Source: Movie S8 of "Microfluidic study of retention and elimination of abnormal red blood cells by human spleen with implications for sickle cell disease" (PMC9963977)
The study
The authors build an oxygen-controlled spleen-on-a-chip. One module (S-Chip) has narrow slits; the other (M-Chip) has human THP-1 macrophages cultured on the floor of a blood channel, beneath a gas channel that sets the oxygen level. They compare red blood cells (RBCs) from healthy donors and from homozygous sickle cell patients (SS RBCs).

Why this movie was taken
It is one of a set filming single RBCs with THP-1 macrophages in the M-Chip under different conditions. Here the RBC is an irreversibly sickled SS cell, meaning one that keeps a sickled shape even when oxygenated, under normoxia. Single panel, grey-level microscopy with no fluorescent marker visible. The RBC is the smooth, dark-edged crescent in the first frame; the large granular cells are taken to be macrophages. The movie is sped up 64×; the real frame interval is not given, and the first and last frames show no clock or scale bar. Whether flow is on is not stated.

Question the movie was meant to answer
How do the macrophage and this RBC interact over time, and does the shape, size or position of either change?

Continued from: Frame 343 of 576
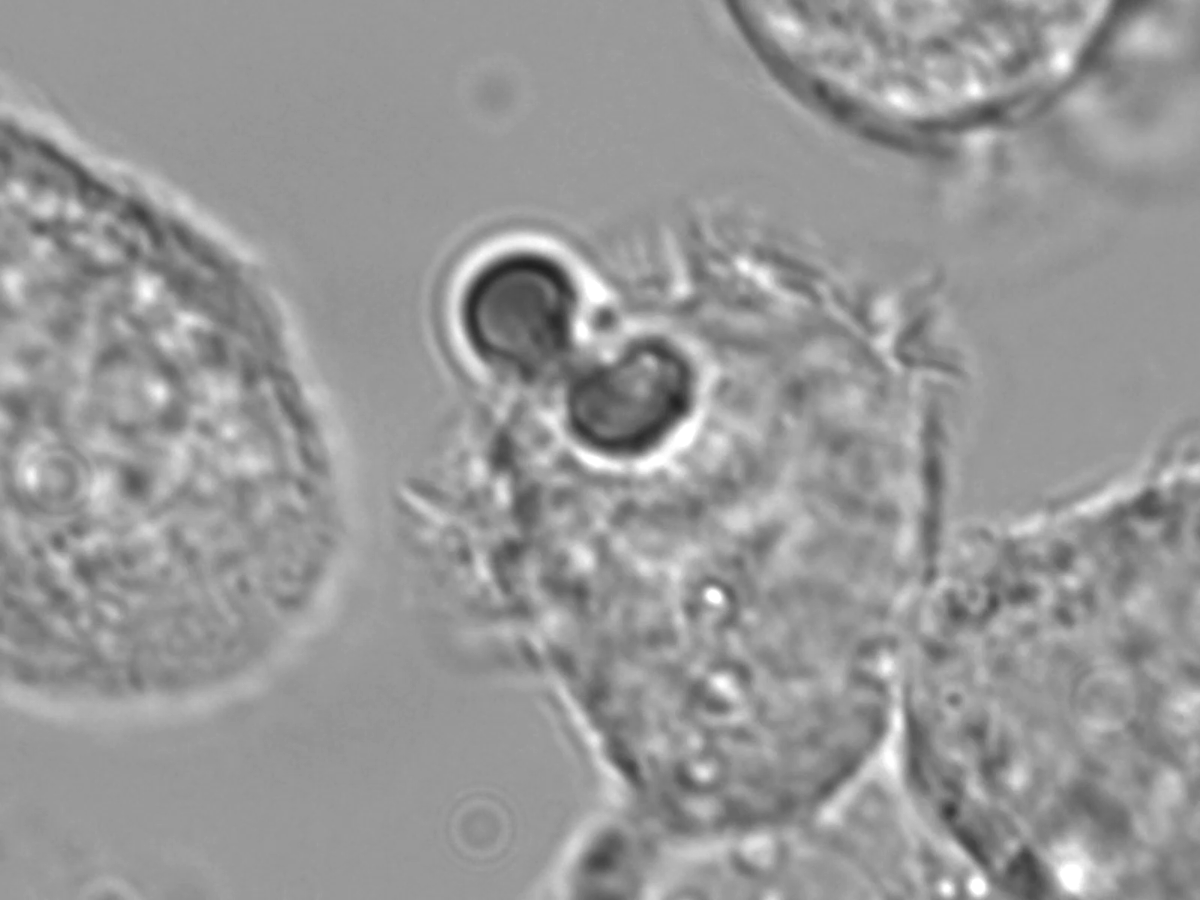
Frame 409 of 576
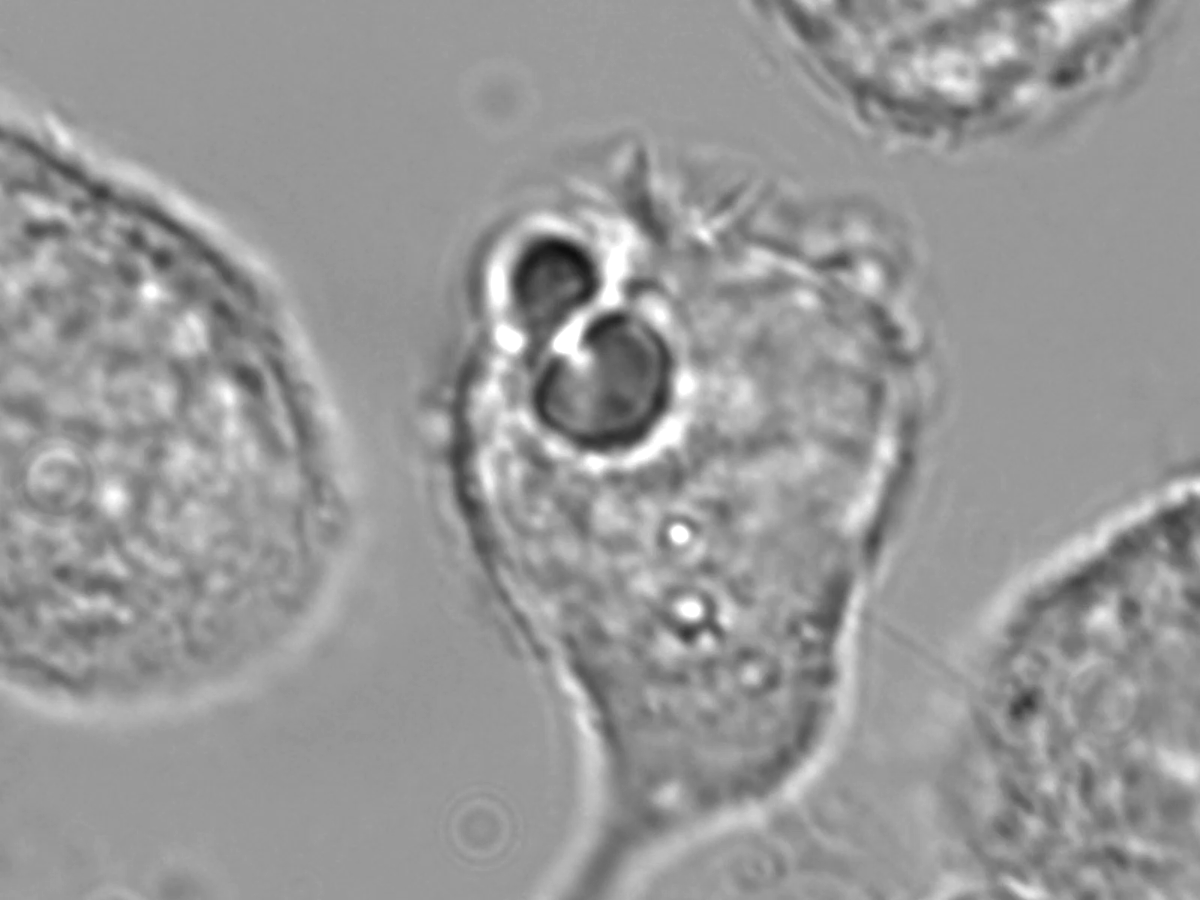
The macrophage keeps drawing the sickled cell inward at first, then the transfer slows, and its own edge rises around the part left outside. The inner lobe grows by about a third until roughly frame 375 and then levels off; the outer one shrinks to little more than half its starting area by about frame 390 and then also holds. This reciprocal change strengthens the case for transfer through the neck over rotation. As growth stops, a pale cleft beside the neck cuts a deep notch into the inner lobe, which could be membrane of the tight rim pressing between the two lobes. The neck is harder to trace by the end, but a tapered link seems to remain, so neither severing nor a sealed phagosome is established.

The macrophage's spiky flank becomes smooth and swells up beside the outer lobe, and late in the interval a faint veil seems to surround it. Actin-driven cup extension could do this, making the outer lobe no longer clearly bare, though the veil may only overlap it in depth.

The macrophage also separates from the neighbour on its far side, with a thin strand, probably a retraction fibre, visible later. Its base narrows into a stalk as ruffles spread over the top, suggesting polarization toward the target end, with rear contraction or weakened adhesion.

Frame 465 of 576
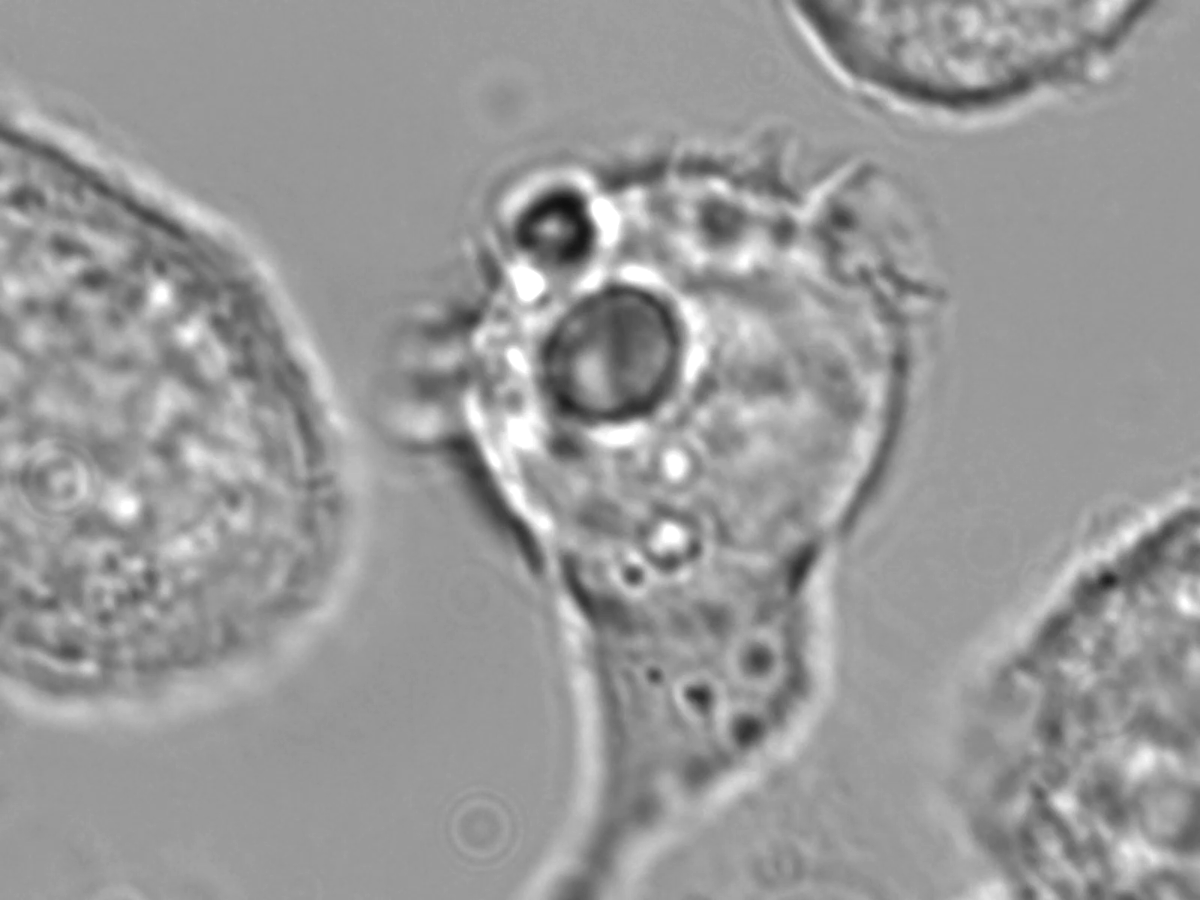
The macrophage has probably pinched the sickled cell in two, leaving the larger part inside its outline and a small remnant at its edge. The outer lobe first stretches toward the inner one, drawing the link into a dark strand. That strand then thins and fades, and the remnant rounds up, separated from the inner lobe. The inner lobe's notch closes into a smooth, complete outline with little further growth, about three times the remnant's area. This sequence fits the rim constricting until the membrane neck breaks and reseals. It resembles trogocytosis only in part, because in other work trogocytosing macrophages take small fragments and leave most of the target (PMC12716991). A thread too fine or out of focus could still connect the pieces, and no label confirms that the inner one is in a closed phagosome.

The remnant may be partly wrapped, but it is not clearly internalised. The inner part stays dark, so there is no visible sign of digestion yet.

The macrophage pinches a sharper waist above its stalk, probably by actomyosin contraction, while blurred protrusions emerge from the flank near the target and a fan-like ruffle unfolds on the far shoulder. Vesicles in the stalk look darker, possibly only through focus.

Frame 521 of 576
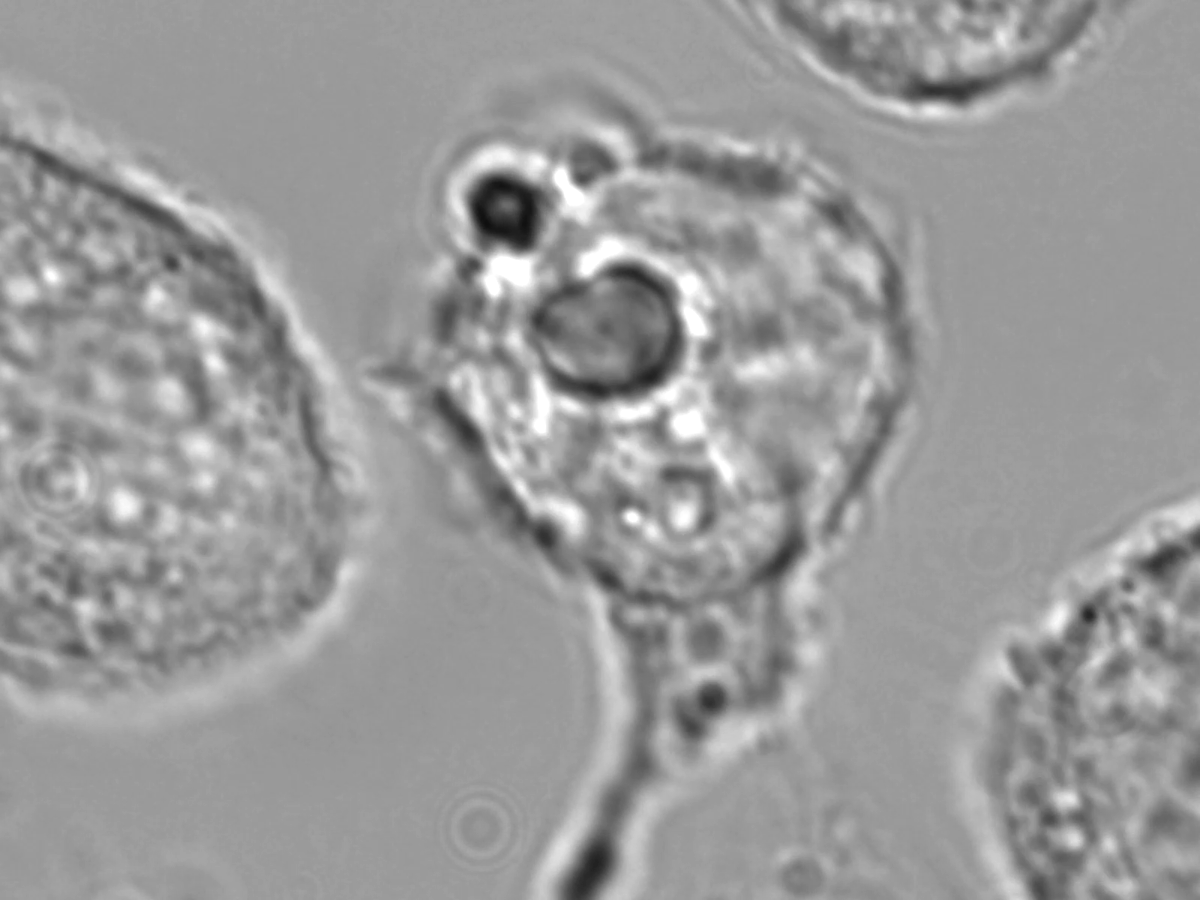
The macrophage holds the larger piece of the sickled cell inside while the small remnant moves outward, which supports the view that the cell was cut in two. The remnant shifts away from the inner piece by about a fifth of its own width and now sits proud of the macrophage's edge, with no visible strand between them, so the partial wrapping I suggested is less likely. Its size does not change; it looks darker, which focus could explain.

The inner piece keeps nearly the same size and stays dark, so there is no visible lysis or digestion. Late in the interval its smooth outline gains a blunt beak and a shallow notch. Pressure from the macrophage's cytoskeleton on a soft, probably phagosome-bound piece could cause this; rotation or an unresolved tether remains possible.

The macrophage's fan-like ruffle collapses into spikes, then the dome smooths and rounds, the flank protrusions beside the target shrink to a fine spike, and the stalk thins. Actomyosin contraction probably drives this rounding. A small bleb-like bump appears beside the remnant at the end.

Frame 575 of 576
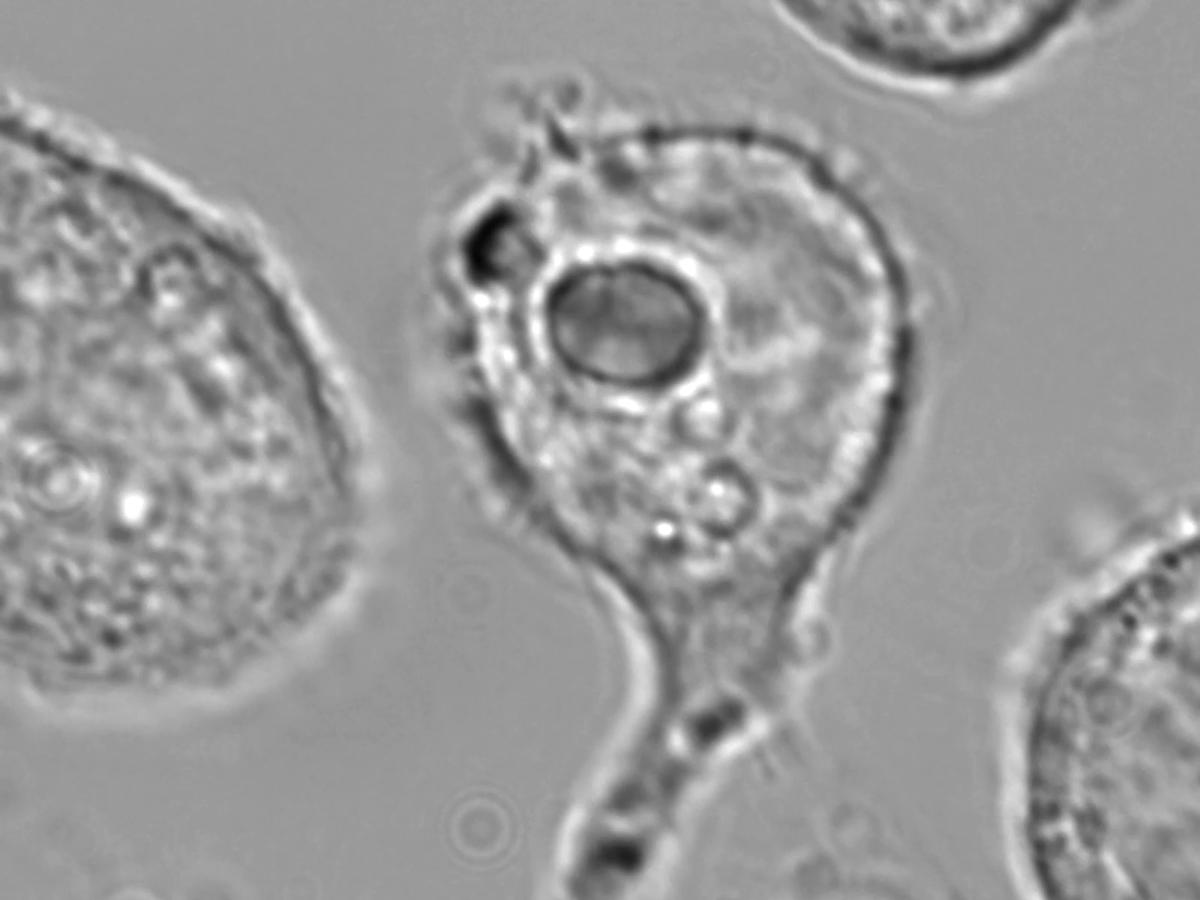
The macrophage keeps its larger piece of the sickled cell intact inside while the remnant moves out and then back to its edge. The remnant first shifts farther from the inner piece until about frame 541, still with a bright outer rim. It then elongates toward the inner piece and moves back by nearly as much, so that it ends almost in line with the macrophage's margin. Actin-driven membrane could be pulling it in, or the remnant and the macrophage's edge could just be shifting past each other. Over the last frames it becomes a dark crescent with a paler inner side, through tilt, partial covering or squeezing; macrophage membrane is not clearly seen around its outer side, so uptake of the remnant is not shown.

The inner piece loses its beak and notch and becomes a smooth oval of similar size. It stays dark, so digestion is still not visible. Its recovery suggests a soft, deformable piece, probably in a phagosome.

The bleb-like bump disappears and spikes grow near the remnant. An abrupt refocus at frame 562 changes the look of every cell, so the sudden loss of the dome's lower boundary there cannot be read as relaxing cortical tension. Irreversible sickling therefore did not prevent apparent uptake of most of the cell under normoxia, although one cell cannot show how typical this is.

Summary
This system models splenic macrophages checking passing red cells: receptors grip abnormal membrane, and actin and myosin pull the target in for digestion. Times are frame numbers, because the movie gives no clock. At frame 1 the macrophage touches one tip of a smooth, stiff-looking sickled cell. It broadens the contact and holds the tip from two sides by frame 87, while the red cell pivots, but no cup closes. Through frames 101–165 the macrophage holds the red cell on a shallow contact while alternately rounding and relaxing. Between frames 172 and 203 the red cell buckles into two lobes covering about half the crescent's area, then becomes a round body on a narrow neck by frame 271. An inner lobe grows as the outer one shrinks, mainly over frames 277–375, probably as contents pass through the neck. The link fades by frame 465, leaving a large inner piece and a small remnant, which moves outward until about frame 541 and then back to the macrophage's edge by frame 575. The inner piece is probably in a phagosome; receptors, actin and phagosome closure are unlabelled.

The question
Clearly answered for shape and position, only partly for uptake. The macrophage binds the sickled cell, holds it, and then apparently engulfs most of it under normoxia. The red cell moves from outside the flank (frame 1) to mostly inside the macrophage outline (frame 575). Its crescent keeps its length through about frame 165, then folds (203), rounds (271), forms an inner and an outer lobe (343) and ends as a smooth oval plus a remnant. The two final pieces together cover about half the original cell's projected area, but folding, rounding and tilt prevent a volume estimate. The macrophage also changes, from broadly spread to a rounded body on a stalk. Bright-field overlap cannot prove internalisation, severing or any wrapping of the remnant, an abrupt refocus at frame 562 complicates the last frames, and digestion is not seen. One cell cannot give a rate or show what normoxia contributes.

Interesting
1. The macrophage may cut the sickled cell in two instead of swallowing it whole, and might leave a fragment in blood if the remnant escaped. This is unlike classical trogocytosis, because the larger part goes in, and stiffer targets are usually taken whole (PMC12716991); macrophages can squeeze targets into dumbbells (PMC8585483). I am moderately confident, because a thin tether could be missed. Label both membranes and the red cell contents, then image in three dimensions.

2. The red cell resists uptake for a long period, then deforms quickly after about frame 170. The macrophage may need to build enough force or adhesion, or the red cell may soften through membrane damage or haemoglobin change. Rounding on the macrophage is not special to this shape: the non-sickled cell in Movie S7 also rounds and becomes lobed before ending as one body inside, while the cell in Movie S9 stays as a round body at the surface to the end. I am confident of the sequence, not the cause. Combine traction or actin imaging with myosin inhibition, and measure red cell stiffness beforehand.

3. The macrophage repeatedly rounds and relaxes, then separates from its neighbour and forms a stalk. Tension cycles could drive uptake, or could be ordinary motility; protrusions on the macrophage above favour some target-independent activity. My confidence in a link is low. Compare macrophages with and without targets using a myosin reporter.

